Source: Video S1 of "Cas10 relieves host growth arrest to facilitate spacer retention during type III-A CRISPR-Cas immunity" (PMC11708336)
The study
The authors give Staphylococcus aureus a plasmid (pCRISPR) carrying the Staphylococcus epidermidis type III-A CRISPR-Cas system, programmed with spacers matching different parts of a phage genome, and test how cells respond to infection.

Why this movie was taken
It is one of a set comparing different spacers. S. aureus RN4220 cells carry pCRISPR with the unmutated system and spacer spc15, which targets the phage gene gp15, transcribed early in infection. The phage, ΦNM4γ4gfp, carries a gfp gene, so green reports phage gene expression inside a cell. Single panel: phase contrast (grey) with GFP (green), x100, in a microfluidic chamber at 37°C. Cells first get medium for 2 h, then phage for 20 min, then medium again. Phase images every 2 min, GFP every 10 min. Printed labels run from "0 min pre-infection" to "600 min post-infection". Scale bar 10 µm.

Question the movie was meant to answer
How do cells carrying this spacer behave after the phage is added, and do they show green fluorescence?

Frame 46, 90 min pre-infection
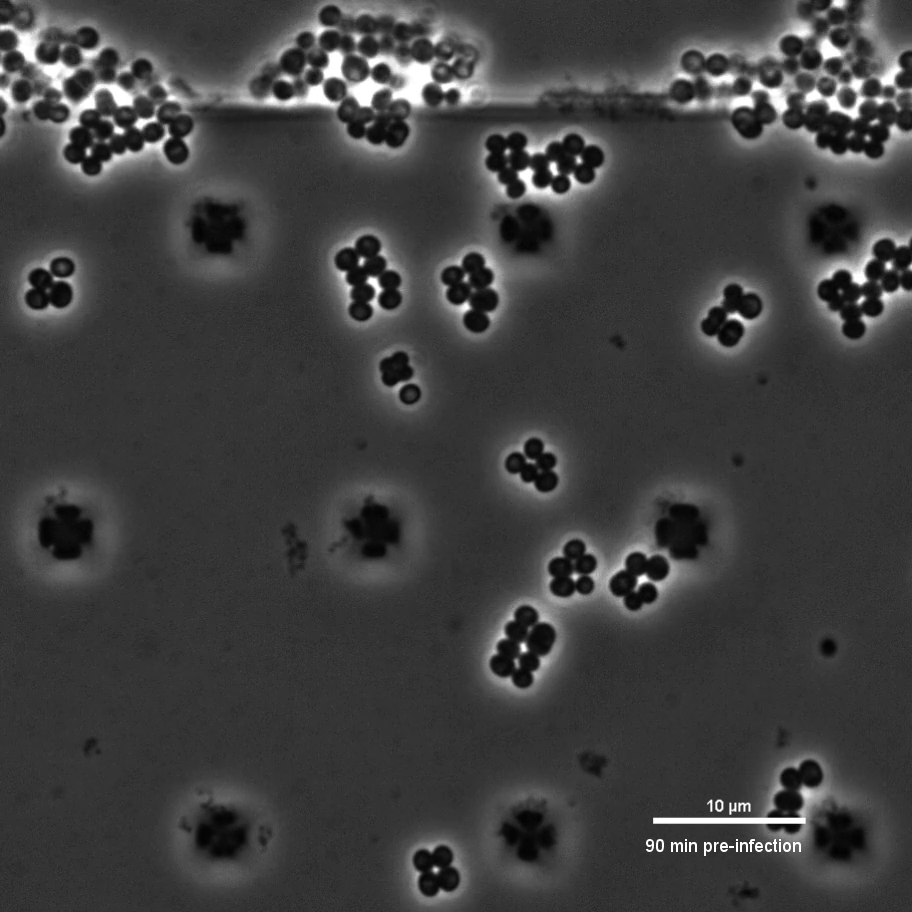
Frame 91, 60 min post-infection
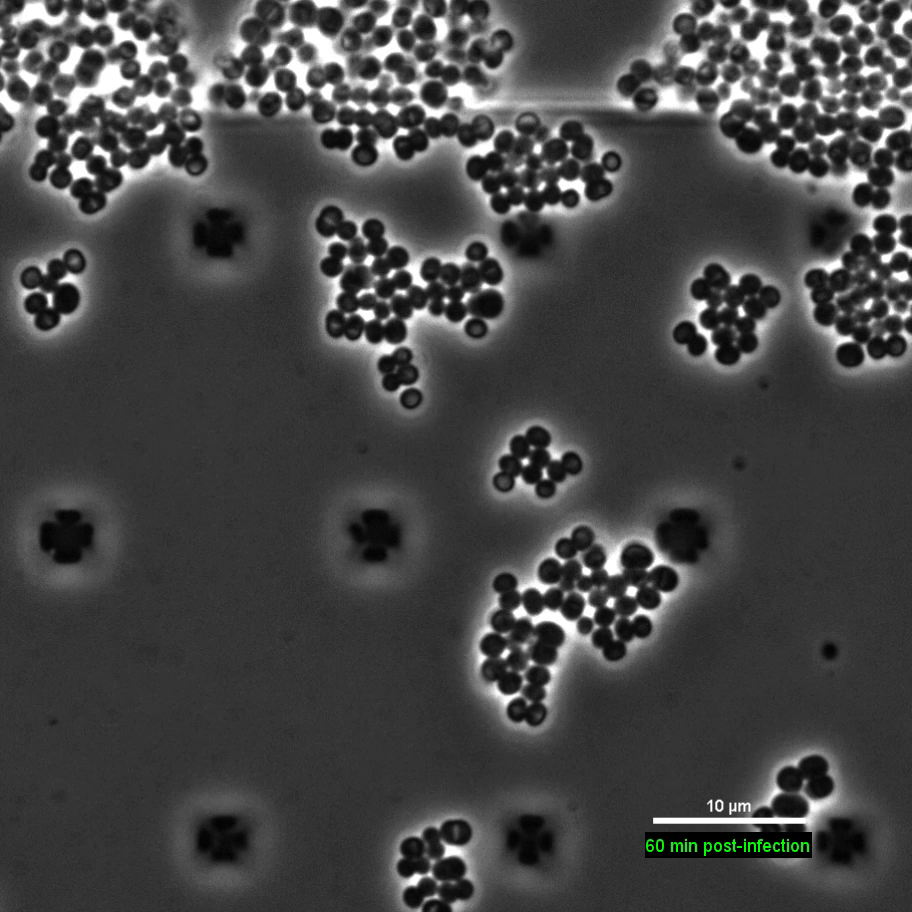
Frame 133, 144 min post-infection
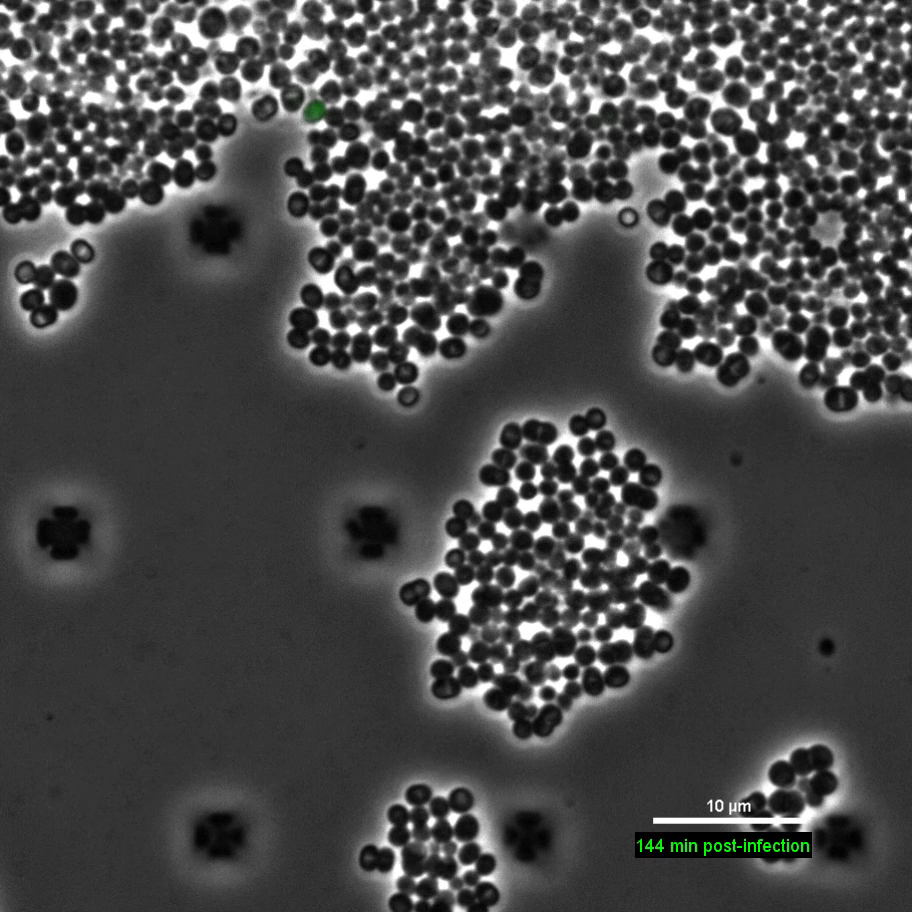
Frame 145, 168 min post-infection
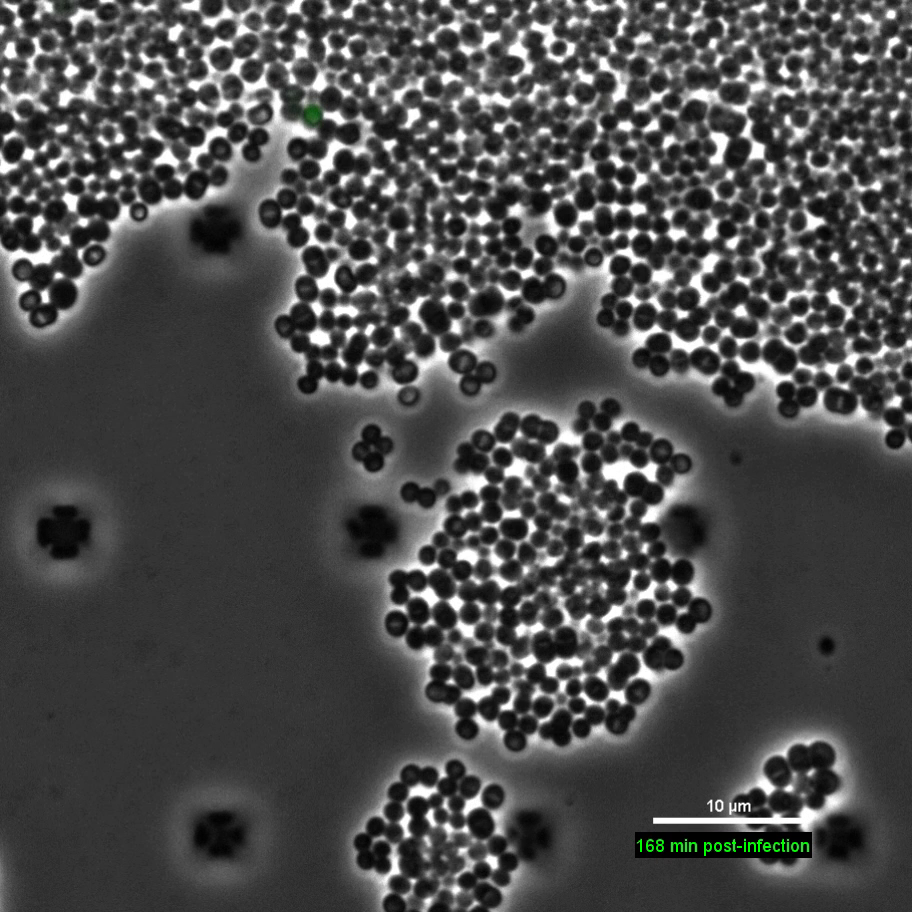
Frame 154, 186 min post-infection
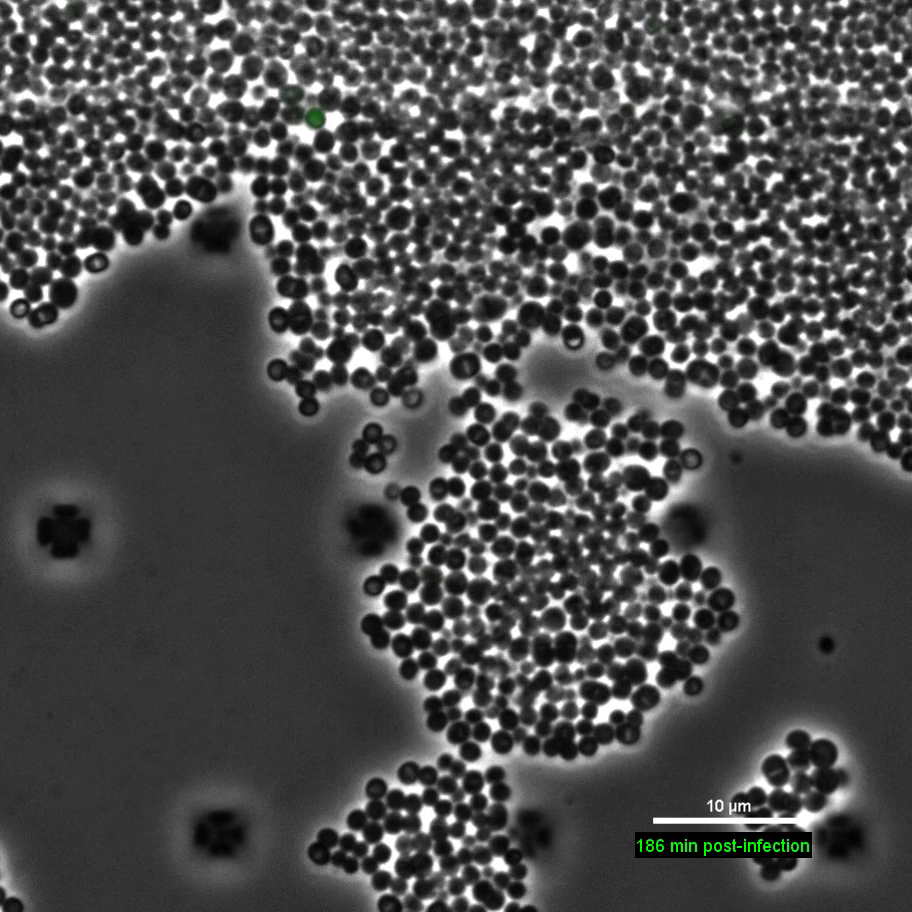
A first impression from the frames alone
Giant undivided cells appear before phage is added. The notes attribute the large arrested cells to phage load, prolonged Csm6 activity or damage. In the close-ups, however, one coccus is already clearly larger than its sisters at 82 to 102 min pre-infection. It remains a very large, dark, undivided body until at least 188 min post-infection, while its neighbours pause, recover and multiply. Large cells also seem present before phage in the lower arm of the central packet and in the packet by the support. Some of the 'lasting arrest' may therefore be a division defect that precedes infection. Guesses include basal activity of the CRISPR plasmid (leaky Cas10 or Csm6), spontaneous DNA damage, or a septation fault. The cell stays dark and intact, so it keeps its cytoplasm while failing to divide.

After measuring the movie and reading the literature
A few giant undivided cells precede the phage
In this film about five of 95 measured bacteria were already unusually large and late in dividing before any virus was added, and afterwards only some of them failed to divide while others did divide.

No film here can show the cause: plasmid-free, non-targeting and mock chambers are not supplied. What the pixels do show is that the large cells are there before phage. Just before addition, 5 of 95 separable cells exceeded 450 pixels against a median of 265. The clearest is born by an ordinary division 16 min into the film and swells as one smooth dark body from about 230 to 540 pixels, 2.0 by 1.5 um, while the other two cells of its tetrad keep dividing. Enlargement after infection is therefore excluded for it.

The five are not alike. Two, this cell and one at the left edge, show no septum and do not divide in the period followed. The giant in the lower arm of the central packet, 784 pixels, has a cleft around phage time and later separates and forms new septa. The large cell by the lower support has a septum at frames 52-58 and has split by frame 62, so it is only a late divider. The fifth divides after phage. The clearest giant itself shrinks and fades to a ghost by frames 170-176, somewhat earlier than the first reader thought, and its undivided sister becomes a pale ring at frames 76-82.

So delayed division can precede infection, but size before phage does not predict lasting arrest. Growth is a separate matter: the two best-measured giants grew with doubling times of 66 and 58 min and stopped at frames 57-66, as packet growth fell from 8-15 to 0.5-0.7 per 1000 min. The sister went against this: it grew slowly (111 min) and at the same rate before and after phage, until it paled. The giants were also already slowing before phage.

Single large unseptated cells also appear before phage in S2, S3 and S9, that is 3 of 5 other movies; none was confirmed in S4 or S7, and not all candidates were inspected. Slow undivided growing cells occur in all six (2/121 to 19/162), with the highest share in S7, which lacks Cas10 nuclease activity. Neither leaky Csm6 nor leaky Cas10 is favoured, and neither is excluded.

The paper does not mention cell size. Figure 1F shows these packets with the giant unmarked, and the text says spc15 cells grew normally. SosA-dependent swelling after DNA damage is the nearest known phenotype. Left as new is a small description: a few cells enter infection already late in division, so the history before phage must be known before an arrest is scored.

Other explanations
1) Unresolved pair or cell about to divide: excluded for A (followed from birth as one body), unlikely for D; true in part for B and true for C, which have a cleft or septum by phage time. 2) Enlargement after phage: rejected for all five, which are large at f60. 3) Leaky Csm6: activated Csm6 halts growth, yet A and B grew; slow undivided cells also occur in dcsm6 (7/254). But no large giant was confirmed in dcsm6, which counts weakly for it. About 0.1. 4) Leaky Cas10 nuclease with SOS/SosA block: swelling fits; against it, one such cell in S9 (cas10HD) and the most slow undivided cells in S7 (cas10HD, 19/162). About 0.06. 5) Inoculum, antibiotic or trapping stress: possible, since cells come from a diluted turbid overnight culture; untested, included in the 0.6. 6) Medium switch as the cause of the stall: whole-field growth does not fall at f62-78 in S3 and S9 (7.5 to 8.0; 7.2 to 6.5) but does in S1, S2, S4 and S7 (6.6 to 1.1; 4.1 to -0.3; 5.2 to 2.0; 2.7 to 0.8). That argues against a general switch effect, though threshold and focus changes limit these slopes.

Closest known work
PMC6851548 (passages opened) is nearest: SosA blocks S. aureus septum progression after DNA damage while wall synthesis continues, so cells swell. Same: enlarged, growing, undivided cocci. Different: induced by mitomycin C or by overexpression (including in RN4220), no phage or CRISPR. Left as new: only the description of a few such cells before phage in this dataset and their mixed later fates. PMC6168285 (abstract only): GpsB overproduction gives enlarged undivided cells. PMC11708336 (source, passages opened): Csm6-dependent arrest after infection. PMC10888962 (preprint, abstract only).

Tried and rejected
First report corrected: it said S2 had only late dividers (a check shows one large unseptated cell), it counted C as a clear giant although it has a septum at f52-58, it mixed up the cells of the lower-support packet, and it left out A' continuing to grow after phage. First segmentation discarded for merging packets; tracker with wrong seeds lost A; one run gave no output. The automated undivided-cell count loses some tracks (A is missing from it) and includes hits on pillars and walls, seen in checks, so the counts are approximate in both directions. 'Permanently undivided' was rejected for B, C and E.

